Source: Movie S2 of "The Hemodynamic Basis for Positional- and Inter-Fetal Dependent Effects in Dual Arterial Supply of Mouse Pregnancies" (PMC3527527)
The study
The authors use MRI, fluorescence imaging and an electrical-circuit model to examine how maternal blood reaches the placentas along the uterine horns of pregnant mice.

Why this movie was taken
It belongs to a set comparing an intact horn with horns in which one supplying artery, either the uterine artery or the uterine branch of the ovarian artery, was tied off. An anaesthetised pregnant ICR mouse (E17.5) had its uterus surgically exposed; after ligation, FITC-dextran (500 kDa) was injected through a tail-vein catheter and the horn was filmed with a fluorescence stereo microscope. Single greyscale view; brightness reports the injected tracer in maternal blood. Printed labels mark "Ligated Ovarian Artery", "Uterine Artery" and "Uterine Horn". Unsure: the caption says the uterine artery was ligated, but the labels say the ovarian one; the labels are followed here. Methods give 1200 frames/min for 0.5 min (50 ms exposure); the movie's playback rate is not stated. No clock or scale bar is mentioned.

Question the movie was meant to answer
With one supplying artery ligated, where, when and in which direction does tracer appear in the vessels of the horn?

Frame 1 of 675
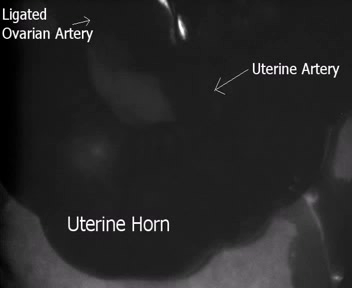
The pregnant horn is fed from both ends. In mice, the uterine artery enters from the cervical side and the uterine branch of the ovarian artery from the ovarian side, and the two join into a continuous arterial arcade in the mesometrium. Side branches from this loop carry maternal blood into the wall and through spiral arteries to each placenta, where it bathes fetal trophoblast directly before draining into uterine veins. At E17.5 the fetuses are near term and depend heavily on this flow.

Following the printed labels, the ovarian input has been tied off, leaving the uterine artery as the labelled open supply. The test is whether its pressure alone can drive blood through the arcade toward the ovarian end, reversing flow in segments the ovarian artery would normally feed. The 500 kDa dextran is too large to leak readily from intact vessels, so over seconds it should report moving plasma.

At present the horn shows no recognisable tracer filling: no vessel is outlined at the uterine artery arrow, and the horn is dark against the paler surrounding tissue. The dim patch in the mesometrial region and the few bright spots are probably autofluorescence or reflection, and serve as the baseline. This darkness says nothing yet about perfusion, because unlabelled blood is invisible here.

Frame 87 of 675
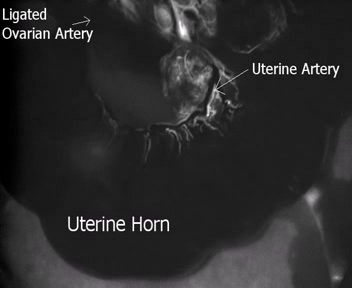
The uterine artery is now driving labelled maternal blood into the horn, and the arcade is filling from its uterine end toward the ligated ovarian end. Tracer first shows faintly at the uterine artery arrow around frame 44, brightens there by frame 58, then extends along the mesometrial edge. Short side branches toward the horn fill in roughly the same order, and a faint segment climbing toward the ovarian side appears last. That sequence supports retrograde supply through the open arcade, although weak collateral entry at the far end is not excluded.

The dark band beside the bright artery is probably the companion uterine vein, still carrying unlabelled blood: tracer is in its arterial phase here. The vascular tissue beside and above the uterine artery fills over the same period, as expected for systemic delivery, so its signal need not come from the arcade. The horn beyond the side branches stays dark, so placental filling is not yet visible.

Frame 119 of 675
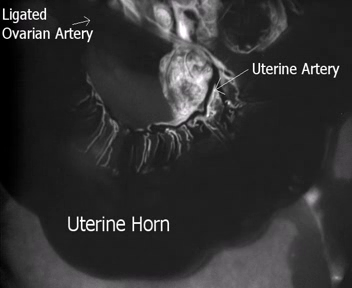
Pressure from the uterine artery keeps pushing labelled blood through the arcade toward the tied-off ovarian end. Tracer climbs further along the ovarian-side segment, and the side branches there light up in sequence: the lower ones lengthen toward the horn by about frame 98, and those further up emerge at about frames 107–119. The stretch nearest the ligature still has no filled branches. Entry from the ovarian end should have filled the upper branches first, so this order strengthens the case for reversed flow and makes substantial collateral entry there less likely.

Mid-horn branches also carry tracer further outward, ending in faint patches that are probably smaller wall vessels. Near the uterine artery, one thin vessel starts out across the horn by about frames 111–119. The dark band beside the artery, and dark stripes between the branches, fit veins still draining unlabelled blood, so venous return is not yet visible. The tissue beside the uterine artery brightens diffusely, probably as its microvessels fill, whereas the artery itself changes little. No placental filling is visible; overlying wall could hide early entry.

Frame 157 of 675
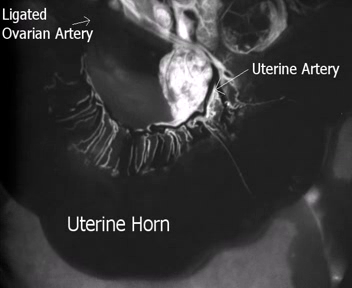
Blood from the uterine artery has now reached the far ovarian-side segment of the arcade. Tracer climbs past its earlier limit toward the ligature, and by frames 144–157 the uppermost side branches there run outward to the horn, after the lower ones had filled. A closed stump would take up little tracer by flow, so this advance suggests these branches are open outlets that draw blood along the reversed segment. No front is seen descending from the ligated end.

Near the uterine artery, two long, thin vessels fill outward across the horn. The one that had already started extends well outward by about frame 133, and a second follows from about frames 125–132. They are probably superficial wall arteries, and their late filling despite the nearby source fits narrow, high-resistance vessels. The tissue beside the artery brightens toward saturation, probably as its microvessels load with tracer. The out-of-focus tissue enclosed by the arcade also begins to brighten, so slower beds are loading behind the arteries. The presumed vein stays largely dark, so little labelled blood has visibly returned from the horn, and placental filling remains undetected.

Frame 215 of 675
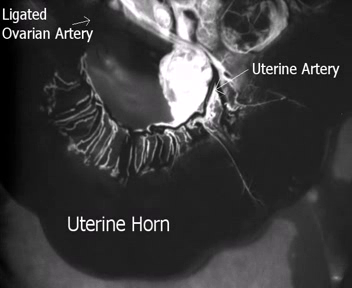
Labelled blood is probably starting to return through the vein while the arteries are still loading. A thin grey streak grows within the dark band beside the uterine artery, which supports reading that band as a vein. It shows first where a small grey wedge of tissue joins the band, is clear beside the artery by about frame 186, and becomes visible further toward the cervical outlet by about frame 215. Tracer confined to a streak suggests a labelled tributary flowing in a layer beside unlabelled blood. The wedge was grey before this interval and keeps brightening, so it may be the tributary or a short circuit feeding it. Glare from the saturated tissue could contribute, although a darker margin separates the streak from it.

The reversed segment keeps supplying the ovarian end: its uppermost branches brighten steadily and end in clearer tufts, probably smaller wall vessels, with still no front descending from the ligature. The two thin vessels crossing the horn near the uterine artery also fill further outward, and the lower one reveals fine terminal twigs, as expected of arteries dividing within the wall. The rest of the horn stays dark, so placental filling remains undetected.

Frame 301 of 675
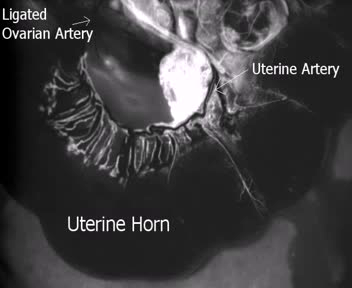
The bolus is passing its peak at the uterine end while its later part loads the ovarian end. The vessels beside the uterine artery crest at about frame 225 and the first side branches past it at about 240, then fade, probably because less concentrated plasma now follows the bolus. The crest moves on in order: the lower ovarian-side branches peak at about frame 260 and the middle ones at about 290, while the uppermost branches and outer tufts are still rising. This sequence is a second sign, separate from first arrival, that blood travels toward the ligature.

Slower, narrower paths are still filling. The long vessel crossing the horn brightens and its terminal twigs spread further, and by about frame 245 a fine new vessel runs outward from the mid-horn branches. Tissue beyond the uterine artery also gains a diffuse haze, probably from capillary loading.

The grey streak brightens within the presumed vein while the band's edges stay dark, so most venous blood still looks unlabelled. The rest of the horn remains dark, with no detectable placental signal.

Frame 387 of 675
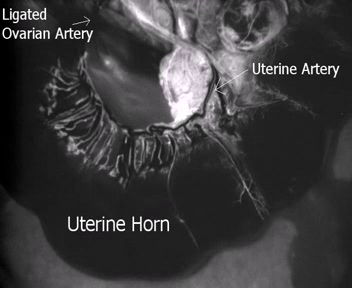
Blood from the uterine artery is now reaching the outer horn wall, while the early bolus washes out of the faster paths. The fine vessel leaving the mid-horn branches carries tracer outward from about frame 315, faintly nears the far (antimesometrial) edge by frame 344, then brightens. It starts long after its neighbours filled, which suggests a narrow, high-resistance wall artery. The long vessel nearer the uterine artery gains a fringe of finer twigs and haze alongside, probably arterioles and capillaries loading.

The saturated tissue beside the uterine artery dims from its upper part downward, revealing branching vessels within. This clearance favours tracer passing through a microvascular bed rather than leaking and becoming trapped. A broad band running from near the ligature toward this tissue instead keeps brightening, and fine vessels cross it by frame 387; it is probably tissue that loads slowly.

Wash-out now spreads along the reversed segment. Its lower branches lose roughly a fifth of their added signal and the middle ones dim slightly, while the uppermost branches and tufts still gain tracer. The grey streak in the presumed vein reaches its brightest in this interval, about 100 frames or more after the arterial crest, as a quickly drained share of the bolus would. The vein's margins stay dark, and placental filling is not detectable.

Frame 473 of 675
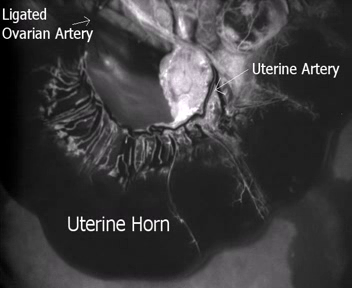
The bolus tail has passed the uterine end, and the horn enters a slow distributing phase in which the narrowest wall vessels still gain tracer. The uterine artery and its first side branches dim only a little more, bottom out at about frames 420–440 and then hold. The fine vessel crossing the mid-horn brightens toward the antimesometrial edge, and by frame 473 short twigs appear near its tip, supporting its reading as a dividing wall artery. Around the long vessel nearer the uterine artery, the trunk fades while thin parallel strands brighten beside it. These may be arterioles or the first draining venules; flow direction is not resolved, so either fits.

The bright tissue beside the uterine artery keeps clearing downward until about frame 470, exposing more of its branching vessels, which again favours passage through a microvascular bed over trapping.

On the ovarian side, the middle branches and the arcade near the ligature are still dimming slowly, as expected if the bolus tail reaches them last. A faint twig extends beyond the uppermost tuft, so tracer supplied through the reversed segment is still spreading outward. The grey streak in the presumed vein fades from its earlier peak, and the band's margins stay dark. Placental filling remains undetected.

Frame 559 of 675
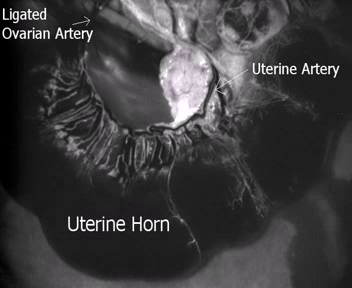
The supplying vessels are gaining tracer again, probably because labelled blood has gone round the circulation and returned diluted. The uterine artery and the tissue beside it stop clearing and brighten modestly together, while the unperfused background holds steady. A slow residual injection could do the same. The middle ovarian-side branches and the arcade near the ligature stay flat, after reaching their lowest level only at about frame 520, so the turn comes later there.

The smallest wall vessels are still loading. The slow vessel crossing the mid-horn now carries tracer close to the antimesometrial edge, and its terminal twig sharpens. By the end of this interval a faint strand also runs beside its middle stretch. In the wall, arteries and veins often travel in pairs, so this is possibly a companion venule beginning to drain, but a late-filling arteriole would look the same. Around the long vessel nearer the uterine artery, the trunk fades further as its twigs spread into a finer, hazier network, consistent with arteriolar and capillary loading. The broad band near the ligature keeps brightening.

The grey streak in the presumed vein is no clearer than before and its dark margins persist, so labelled return has not visibly grown. Placental filling remains undetected.

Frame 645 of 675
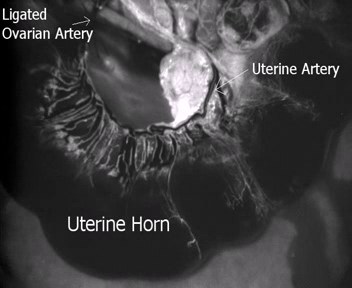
The horn is approaching a mixed state. The second rise in the uterine artery and the tissue beside it continues but flattens by about frames 600–645, with the tissue's saturated lower part spreading back upward. Recirculating, diluted tracer that enters about as fast as it leaves would do this; slow accumulation could contribute.

The finest wall paths keep loading. The strand beside the slow mid-horn vessel becomes clearer, still either a companion venule or a late arteriole. Another faint thread leaves the branches nearer the ovarian side, and twigs and haze around the long vessel near the uterine artery spread further. The broad band near the ligature is still slowly brightening and has shown no wash-out, unlike the arteries, which fits a slowly loaded tissue.

The reversed segment's branches and tufts change little, so the ovarian end retains tracer without any sign of a front from the ligature. The grey streak keeps about the same brightness within the presumed vein, and its dark margins suggest that most returning blood still carries little tracer. Placental filling remains undetected.

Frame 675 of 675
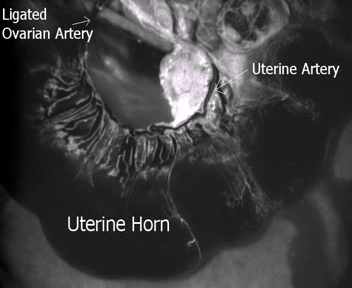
The horn's circulation has settled into a near-steady distribution: over this short interval no new vessel fills and none clearly empties. The ovarian-side branches and tufts stay labelled, as do the slow wall vessels, probably because recirculating tracer now enters about as fast as it leaves. The bright tissue beside the uterine artery no longer changes noticeably, so its earlier rebrightening has levelled off. The presumed vein keeps its grey streak between dark margins, which means labelled and largely unlabelled streams still run side by side and venous return remains incomplete.

Flow direction therefore rests on the earlier filling order and the wash-out that began at the uterine end. Both indicate that the uterine artery supplied the arcade as far as the ovarian-side branches, which fits the printed labels better than the caption. The movie does not show whether this supply is sufficient for the placentas, since their filling was never detected through the overlying wall.

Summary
In pregnant mice, the uterine and ovarian arteries feed an arterial arcade along the horn from opposite ends; in rats, inflow to this loop is normally bidirectional (PMC8409555). Side branches carry maternal blood into the wall and toward the placentas. Here, by the labels, the ovarian input was tied off. Tracer appeared at the uterine artery around frames 41–45 and spread along the arcade: mid-arcade by about 60–85, ovarian-side branches from 87, upper ones by 107–119, and the branches nearest the ligature by 144–157. The bolus crest followed the same order, from about frame 225 at the uterine artery to 290 in the middle ovarian-side branches. Uterine-end vessels bottomed out at about 420–440 and then brightened again, probably from recirculation. Narrow wall arteries filled late, one nearing the antimesometrial edge by frame 344 and still brightening through 645. Distribution was nearly steady by frame 675. The presumed vein stayed largely dark, and placental filling was never detected. Times are given in frames because the playback rate is unknown; at 20 frames/s the file would last 34 s, longer than the stated 30 s.

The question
The movie answers this partly. Where and when are clear for surface vessels: tracer enters at the uterine artery, passes along the arcade and its branches, and reaches the last ovarian-side branches about 100 frames later. Direction is well supported, from the uterine end toward the ligature, by arrival order (frames 41–157) and by the order of the bolus crest (225–290). No front descended from the ligature, although minor collateral entry cannot be excluded. In the study's intact-horn movie, tracer enters from both ends at about the same time and the ovarian-side branches fill from the ovarian end, so flow in that segment here is reversed. The label–caption conflict looks like an exchange of captions: the companion movie captioned as ovarian ligation is labelled as uterine ligation and fills from the ovarian end. In each, the filling agrees with the labels. Placental supply is unanswered.

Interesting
1. One open input fills the wall more slowly. In the intact horn, thin wall arteries are well outlined across the horn within about 100 frames of first arrival, and hazy wall beds and broad bands beside arteries fill later; here one comparable artery nears the edge only about 300 frames after arrival. This may reflect lower driving pressure far from the only source. Low to moderate confidence, because animal, injection and exposure may differ. Filming one horn before and after ligation would test it.

2. The presumed vein carries a grey streak between dark margins, first seen beside a small grey wedge. It peaks at about frames 320–370, well after the arterial crest, then fades. Labelled and unlabelled blood may run side by side without mixing, tracing one fast-draining tributary. Moderate confidence; glare is possible, but a dark margin separates the streak from the bright tissue. Confocal line scans would test this.

3. One slow wall artery gains a parallel strand by frame 559. It may be a companion venule, since the intact horn shows broad bands filling late beside wall arteries, and its delay would then estimate wall transit time. Low confidence, since a late arteriole looks alike. Velocity imaging followed by smooth-muscle actin and endomucin staining would distinguish them.

4. A broad band near the ligature brightens steadily from about frame 105 to the end, without wash-out, and shows fine crossing vessels. It is probably slowly loading tissue, although a vein is possible. It starts no earlier at the ligated end, so it gives no sign of collateral entry. Low confidence; venous staining would identify it.

